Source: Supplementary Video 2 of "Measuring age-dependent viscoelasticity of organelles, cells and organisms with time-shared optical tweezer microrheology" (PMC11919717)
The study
The authors split one laser beam into two rapidly alternating optical traps, one oscillating to drive a microsphere and one static to detect its position, and use this (TimSOM) to measure mechanical properties of protein droplets, cells and worms.

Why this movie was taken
It is a representative TimSOM measurement on a condensate made in vitro from the proteins MEC-2 and UNC-89; no cells are filmed. A carboxylated microbead is embedded in a droplet and driven by the trap. Other droplets may be in view. Single panel, greyscale transmitted-light appearance; no fluorescent marker is mentioned. Droplets were measured at 0 h and 24 h after formation; which one this is, the driving frequencies and amplitudes shown, and the frame interval are not stated with the movie. There is no printed clock. Scale bar (black, bottom left) 5 µm.

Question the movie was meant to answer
What do the embedded bead and the surrounding droplet do, if anything visible, while the trap is applied during the measurement?

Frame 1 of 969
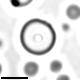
The system is a protein condensate: MEC-2 and UNC-89 have separated from solution into a dense phase, held together by many weak, reversible contacts. MEC-2 is a stomatin-family protein needed for touch sensation in *C. elegans* neurons, and UNC-89 is a giant obscurin-like protein. In other work, the SH3 domain of UNC-89 binds MEC-2's proline-rich C-terminus and helps its condensates mature from liquid-like toward solid-like, a state thought to help carry mechanical force.

When bonds rearrange faster than they are loaded, the protein network flows; when they outlast the push, it stores energy elastically. The oscillating trap probes that balance by pulling the bead against the network, and the bead's amplitude and lag give stiffness and viscosity.

Here one droplet about 6.5 µm across encloses a faint ring near its centre, probably the bead, well away from the interface. Surface tension has made the droplet nearly round, as it has its smaller neighbours, which remain separate. The upper-right edge is slightly flattened and angular, perhaps from incomplete relaxation after a fusion or from a small droplet touching it; a stiffened surface is also possible. Roundness alone cannot reveal age, since a hardened droplet can keep its earlier shape. One still frame shows no driven motion yet.

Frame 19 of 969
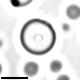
The trap is probably already displacing the bead through the condensate. The faint central ring moves about 0.05 µm toward the droplet's angular side by frame 19, about five times the uncertainty of a single position, so the protein network around the bead is being sheared by a small, smooth push. One movement in one direction cannot yet show whether the bead will return, so it is not by itself proof of an oscillating drive.

The droplet as a whole moves far less, about 0.01 µm. Most of the bead's movement is therefore relative to the surrounding protein, which must stretch its contacts or exchange them to let the bead pass. How much of each happens cannot be read from movement alone.

The flattened, angular part of the interface persists. Surface tension would round off such a corner quickly in a low-viscosity droplet, so this weakens the idea of a fast-relaxing fusion. A slow, stiffened interface or an adhering small droplet remains possible, but without a frame interval no relaxation time follows. The neighbouring droplets stay put and separate, probably because they have settled on the glass, and none shows a response to the trap.

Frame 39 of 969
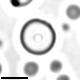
The bead now reverses and travels back through the droplet's centre, as a bead pulled by an oscillating trap should. By frame 39 the ring has given up the whole of its earlier offset, about 0.04 µm, and its path is smooth from frame to frame, so this is real movement and not noise. The protein network lets the bead go and come back without a jump, which argues against the bead breaking through it.

The reversal does not separate liquid from solid, because an oscillating trap returns the bead in either material. The droplet's outline shifts the same way by roughly 0.02 µm while keeping its shape, angular part included. Some of the force on the bead therefore probably reaches the whole condensate, which gives slightly. The neighbouring droplets do not follow, so this is not movement of the stage or camera.

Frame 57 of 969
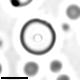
The bead carries on past the centre and reaches the opposite end of its stroke, about 0.08 µm from where it turned near frame 19. It turns again at about frame 59. Two turning points about 40 frames apart make a driven stroke much the best reading, and the protein around the bead is being sheared first one way and then the other.

The droplet itself is not quite still. Its left and right edges move together by about 0.02 µm while its shape holds, so force on the bead passes through the protein network and shifts the whole body slightly. The droplet is probably held by adhesion to the glass; a freely floating one would be carried further by a slow pull. The bead moves several times more than the droplet, so most of the yielding is in the protein around it. The angular interface persists, with no sign of rounding.

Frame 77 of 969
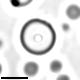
The bead returns toward the droplet's centre and completes its first full stroke, about 76 frames long and 0.08–0.1 µm from end to end. The return follows a smooth curve like the outward run, so the MEC-2–UNC-89 network has been loaded in both directions without a visible tear or slip.

The droplet's diameter is unchanged, which bears on whether the measurement disturbs the material. MEC-2 and UNC-89 in the dense phase can exchange with protein in the surrounding solution, and local warming by a trapping laser could in principle shift that balance, shrinking or growing the droplet. Neither is visible, so any heating is too weak, or has acted too briefly, to change the amount of condensed protein noticeably. The smaller neighbours keep their sizes too, giving no sign of protein passing from small droplets to large ones. Constant size does not rule out molecular exchange or slow hardening inside, and the persistent angular interface still does not tell us the droplet's age.

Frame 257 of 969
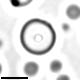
The trap drives the bead through the condensate in a regular, slow oscillation, and after more than two further strokes the droplet keeps its shape. The bead reaches the angular side near frames 93, 173 and 247 and the opposite side near 127 and 213, so each cycle lasts about 76 frames and spans about 0.1 µm. The stroke neither fades nor grows steadily, so MEC-2–UNC-89 contacts are stretching or exchanging under repeated load without visible damage. The trap also recentres the bead, so its return does not prove elastic recovery.

The whole droplet rocks in the same rhythm by about 0.025 µm, as an unchanged shape, and reaches its turning points some 8 frames before the bead. A possible reason is that the droplet's hold on the glass resists like a spring, so its shift follows the force promptly, while protein flowing around the bead makes the bead lag. A direct pull of the moving trap on the droplet is another explanation. Neighbouring droplets neither rock nor merge, so the motion belongs to this droplet alone. The persistent corner further weakens a fast-relaxing fusion.

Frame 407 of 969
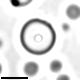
The bead keeps straining the condensate at the same slow pace, completing two more strokes. It reaches the opposite side near frames 285 and 361 and the angular side near 325 and 403, again about 76 frames per cycle and about 0.1 µm from end to end. The steady period shows that the trap sets the timing, and the steady stroke shows no obvious progressive softening or stiffening.

The bead moves four to five times as far as the droplet's outline, so most of the yielding is shear in the protein network close to the bead, with the remainder a small rocking of the whole droplet. The stroke is small beside the bead's size, and MEC-2–UNC-89 contacts could accommodate it by stretching or by unbinding and rebinding. The bead still turns later than the droplet, by about 8 frames, which would suit some viscous loss around it if the droplet's shift follows the force. Without the trap's own position and force that remains a guess. The droplet's size, its angular edge and its neighbours are unchanged.

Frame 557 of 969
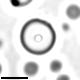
The condensate is still being sheared by the same slow drive, and its response looks much as before. The bead swings to the opposite side by frame 437, back to the angular side by 477, away again by 517 and back by about 550, so the cycle is still close to 76 frames and the stroke about 0.1 µm.

The bead moves smoothly, without a jump, so the protein network shows no sign of tearing or of the bead suddenly slipping free. MEC-2–UNC-89 contacts probably stretch or exchange gradually around it. Strain around a small driven bead fades with distance, so protein near the interface moves far less: the outline rocks by only about 0.02 µm and keeps its angular shape.

About seven strokes at one speed have produced no trend in the bead's travel, so there is no sign of large softening or hardening. Subtle changes would be missed, and droplet age remains undetermined.

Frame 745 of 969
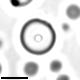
The trap has doubled its pace, so the condensate is now loaded and unloaded twice as fast. After frame 557 the bead returns to the droplet's centre and rests there for several frames, around 567–575. It then resumes with strokes of about 38 frames instead of 76: it turns on the angular side near 599, 637, 671 and 711 and on the opposite side near 583, 619, 659, 695 and 729. This is what a stepwise frequency sweep would do. In earlier dual-trap work on these proteins the drive also doubled at each step (PMC10635833).

The bead now covers about 0.08 µm, some 20% less than before, while the droplet's rocking shrinks only slightly, to about 0.02 µm. Contacts have less time to rearrange within a faster stroke, so the network may resist more, either elastically or through viscous drag. A smaller trap movement cannot be excluded. The bead's delay behind the droplet has also shortened, to roughly 2 frames of 38, which would fit a more elastic response if the droplet's shift follows the force.

The droplet's size, angular edge and neighbours persist, so the faster loading leaves no visible lasting deformation.

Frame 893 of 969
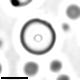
The condensate is still being sheared at the doubled pace, and many cycles have left its overall state unchanged. The bead turns on the angular side near frames 749, 789, 823 and 863 and on the opposite side near 767, 805, 845 and 881, so the period holds at about 38 frames. Its stroke stays at about 0.08 µm, with no decline within this speed.

The whole droplet continues to rock in the same rhythm by about 0.02 µm, slightly ahead of the bead, and its shape does not change. The neighbours stay still. This fits MEC-2–UNC-89 contacts deforming or re-forming around the bead without visible accumulated damage, while a small part of the load is passed to the droplet as a whole. In other work, MEC-2–UNC-89 co-condensates become elastic at slower loading rates after 24 h than when fresh (PMC10635833); this recording is probably too short to show such ageing. Whether the proteins here resist mainly elastically or viscously still needs the force and phase signals.

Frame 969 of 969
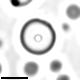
The trap doubles its pace once more, and the bead's travel drops to about half of what it was at the slowest speed. The bead lingers on the angular side around frames 901–913, then turns near 919, 927, 937, 945 and 955, a cycle of about 19 frames. Its stroke is now only about 0.05 µm, less than at either slower speed. The droplet's rocking shrinks too, to roughly 0.015 µm.

The network therefore gives way less within each faster stroke, as expected when MEC-2–UNC-89 contacts have less time to rearrange or when viscous drag grows with speed. The change follows the drive's pace, so it is not evidence of ageing, and a reduced trap movement could also contribute. In other work these condensates dissipate slow loads and become mainly elastic under fast ones (PMC10635833).

The recording ends with the droplet's size and angular edge essentially as they were, with no tear, no fusion and no visible lasting deformation. That suits a gentle probe, but the images alone cannot show how much work the contacts store or dissipate, or whether the droplet is fresh or aged.

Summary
MEC-2 and UNC-89 form a dense protein network held together by many weak contacts, and surface tension keeps the droplet nearly round. The trap pulls an embedded bead back and forth against this network: contacts that outlast the push store energy, while those that rearrange faster let the network flow.

The bead oscillates from the start, along one line, in three stages. Until about frame 555 each cycle lasts about 76 frames and spans about 0.1 µm. From about 575 to 890 the cycle is about 38 frames and the stroke about 0.08 µm. In the last 60 frames it is about 19 frames and the stroke about 0.05 µm. The pace doubles at each step, as in a frequency sweep, with brief holds between.

The droplet, about 6.5 µm across, keeps its size and angular edge, but it is not motionless: it rocks as a whole in the same rhythm, by about 0.025 µm at first and less later, while its neighbours stay still. Most of the yielding is therefore in the protein around the bead, with no visible lasting damage. No frame interval is given, so these periods cannot be converted to hertz.

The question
The movie answers this clearly for the motion. The bead is driven in a smooth oscillation that speeds up in two doublings, and its travel falls as the pace rises. Within each stage there is no clear trend in the stroke, so the fall goes with speed and not with time. A network that resists faster loading more would do this, but the trap's own travel is not visible and may also have changed.

The surrounding droplet shows no bulk deformation. Opposite edges shift together in the direction of the stroke, by about a fifth to a quarter of the bead's travel, and no shift appears across it. The images cannot give stiffness, viscosity or droplet age; those need the trap's force and phase signals.

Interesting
The droplet reaches its turning points before the bead does, by about 40° of a cycle at the slowest pace and about 17° at the doubled pace; the last stage is too short to be sure. The lead is measured, but its cause is a guess: adhesion to the glass may act as a spring, so the droplet's shift follows the force while protein flowing around the bead makes it lag. The shorter lag at higher speed would then mean a more elastic response, as earlier work reports for these condensates (PMC10635833). The moving trap pulling directly on the droplet is an alternative. Comparing the droplet's shift with the recorded trap force, and repeating without a bead, would test this.

The angular part of the interface never rounds. Its cause is open: a stiffened surface, an adhering small droplet or pinning to the glass. Three-dimensional imaging, with photobleaching there and elsewhere on the rim, could separate these. One neighbour also seems to touch another droplet at the edge of the field without merging; a wider view, and droplets brought together by traps at 0 and 24 h, would test whether hardening blocks fusion.

The pale centres of several neighbours darken gradually and the bead's ring becomes more complete, while outlines change by well under 0.1 µm. Focus drift is the likeliest explanation, because droplets away from the trap change too. Focus-locked quantitative phase imaging, with and without the laser, would distinguish it from a change in protein density.

